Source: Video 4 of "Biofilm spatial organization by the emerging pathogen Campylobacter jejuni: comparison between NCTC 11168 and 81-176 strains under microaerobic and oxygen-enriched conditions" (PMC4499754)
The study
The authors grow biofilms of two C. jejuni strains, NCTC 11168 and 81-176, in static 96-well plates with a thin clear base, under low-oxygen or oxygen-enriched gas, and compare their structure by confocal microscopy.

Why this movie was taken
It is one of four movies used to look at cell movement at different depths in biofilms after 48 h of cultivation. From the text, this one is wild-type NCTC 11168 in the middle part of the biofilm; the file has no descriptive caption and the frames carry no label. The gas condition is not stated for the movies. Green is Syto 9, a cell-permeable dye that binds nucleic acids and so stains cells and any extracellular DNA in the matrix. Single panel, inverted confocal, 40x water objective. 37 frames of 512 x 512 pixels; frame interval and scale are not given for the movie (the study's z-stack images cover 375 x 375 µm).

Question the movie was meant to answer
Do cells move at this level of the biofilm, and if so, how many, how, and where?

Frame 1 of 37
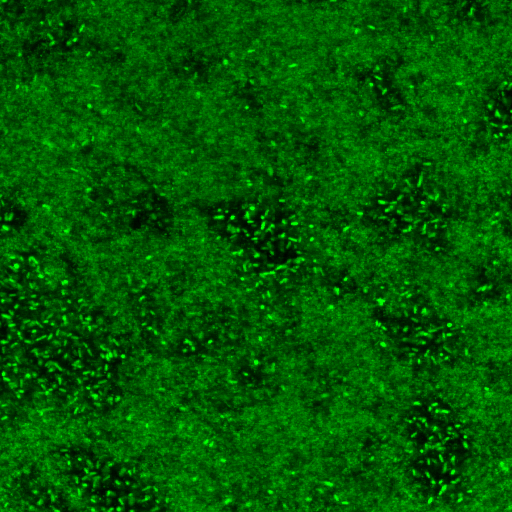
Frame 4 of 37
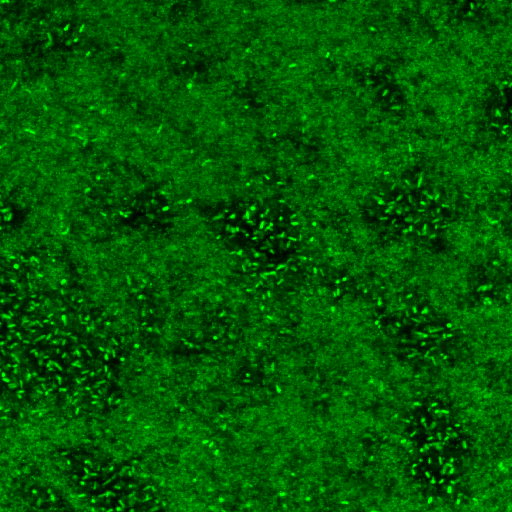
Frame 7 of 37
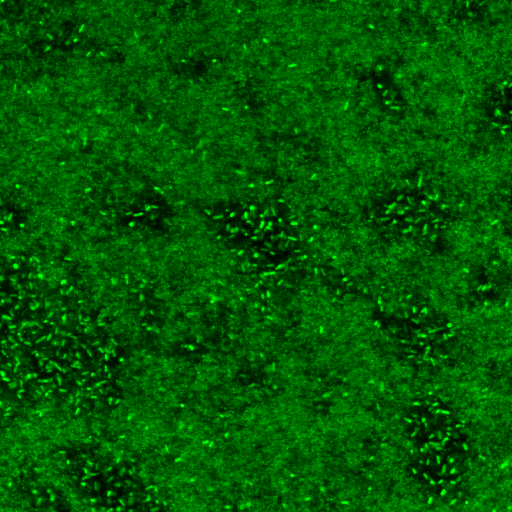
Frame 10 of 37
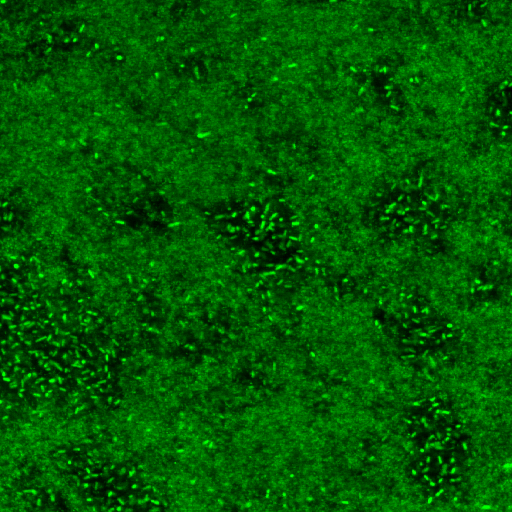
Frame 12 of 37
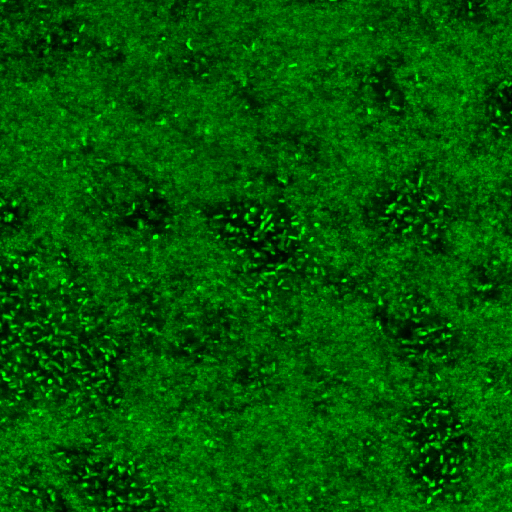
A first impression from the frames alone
Loss does not add up over time: a stable majority plus a flickering minority. From the notes: about one in ten sharp cluster profiles loses its place per frame, yet seven in ten places are still occupied after 36 steps. If every cell ran the same independent risk, almost none would remain. The haze shows the same mismatch, with three in ten lost per step but half still occupied. Inference: the biofilm holds distinct persistent and mobile states, or cells often leave view by tilting and come back to the same site, or vacated sites are refilled. Each would be a different biology: permanent attachment, tethered wobble, or preferred docking sites.

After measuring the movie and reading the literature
Settled cells stay; a minority causes most flicker
In one field of a bacterial biofilm, about 7 in 10 cell positions inside six clusters were still occupied at the end of the movie, while the 1 in 8 detections at rarely filled positions produced about 6 in 10 of the frame-to-frame losses.

Tests that could not be run come first. Nothing here shows why cells stay or what brief visitors do: there is no viability stain, flagellar mutant, depth series or stated interval. One field cannot show that the pattern is general.

The reader's mismatch is real. Of 284 sharp positions in six clusters in frame 1, 251 are occupied in frame 2 and 200 in frame 37, where chance is about 23%. One shared risk would leave almost none above chance. An immobile movie made with this movie's own noise loses under 2% per step in clusters against 9.4% measured, so cluster loss is not just noise; in haze the control loses 9-11% of a measured 22%, so that figure is about half suspect. The same measure finds almost no persistence in the two bottom movies and little in the 81-176 middle movie.

Unequal cells explain it. Positions filled in all five previous frames lose their cell 2% of the time (122 of 6,063); newly filled ones 75% (258 of 344). The 12% of detections with little history give 63% of losses, rising to 77% when a 5 px shift is allowed. The remainder comes from settled or half-settled positions, so visitors are most of the flicker, not nearly all.

Of the reader's three readings, distinct persistence is supported. Return of the same cell is partly supported, but mostly as wobble: of 48 established places empty for three or more frames, 44 filled again, 31 never lost more than 30% of their signal, and centre-only patches matched at 0.87 against 0.58 for different cells. Most of the nine brightest show one rod or rod group shifting. Ten dimmed by more than half and might have tilted away. The match is below that of continuous cells (0.92), so identity is statistical, not proved per cell. Docking has a weak signal: visitor positions are refilled 7.5-11.9% of the time against 4.1-6.6% at random points, which blinking dim cells could also give.

Two states or a continuum is open. A heavy-tailed dwell law fits cluster arrivals modestly better, but a crowded mobile movie also departs from one exponential.

The paper already reports motile, less motile and sessile cells, with less movement in the middle. Figures 1-5 and Tables 1, 2 and 6 plot no movement. A later paper reports a motile subpopulation in another strain, and surface work shows attached cells making confined movements. What is left is a count of a stated result, hence low interest.

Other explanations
(1) Detection noise only: rejected in clusters (1.4-1.9% simulated against 9.4%), not excluded for about half of the haze loss. About 3% for clusters.
(2) Docking or refilling. Against: established places that refill mostly keep their signal and shape. For it: 160 brief-visitor places are reoccupied 7.5-11.9% of the time in the next frames against 4.1-6.6% at random empty points, roughly a factor 1.1-2.9 above. This runs against my earlier statement that it is barely above chance; dim cells blinking at threshold or cells close to the plane would do the same. About 10% as a real minor process.
(3) Tilting out of plane and back: the 10/48 gaps with signal <50% fit; not tested, no z data. Likely a minor contributor, about 10% as the main cause of returns.
(4) Continuum instead of two states: a heavy-tailed dwell law beats two exponentials by AIC 5-11 in clusters, 0.6-5 in haze. Nearly as likely as two states; pixels cannot decide.
(5) Slow drift or focus change: up to about 1 px late; may add to established places falling 0.98 to 0.82, cannot give the one-frame loss.

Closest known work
Nearest: PMC4499754 itself (opened): states that motile, less motile and sessile cells coexist in these biofilms, from this movie set. Left as new: only the counts (occupancy, history-dependent loss) and the finding that most returns are small shifts. PMC4927563 (opened, passages): motile subpopulation within strain Bf biofilm, more at the bottom; no dwell times in the passages read. PMC5491521 (opened, passages): adhering bacteria of eight strains stay attached while making confined movements; on surfaces, not in biofilm clusters. PMC4604555 (opened, passages): lone E. coli detach more than clustered ones, over hours. PMC9273218 (opened, one passage): swimmers tracked in a biofilm matrix. PMC4148357 (opened, passages): flagella and eDNA in C. jejuni biofilm; no live dwell data in the passages read.

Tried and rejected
My first wording, that nearly all turnover is visitors, failed the decomposition: 63%, or 77% with 5 px tolerance. The larger-patch identity test was weakened because patches contain fixed neighbours, and brief-visitor returns also scored 0.69-0.83; it was replaced by a centre-only patch with a different-cell control. Lasting exchange (7 departures, 8 arrivals) was dropped: several are noise or small shifts. Gap-closing in dwell fits was dropped: it creates chance runs in Videos 1 and 3. Without it Video 3 is about one exponential at 3 px, but Video 1 (mobile, crowded) still prefers two exponentials by 16-51 AIC, so better fit by two exponentials alone is not proof of two cell states.

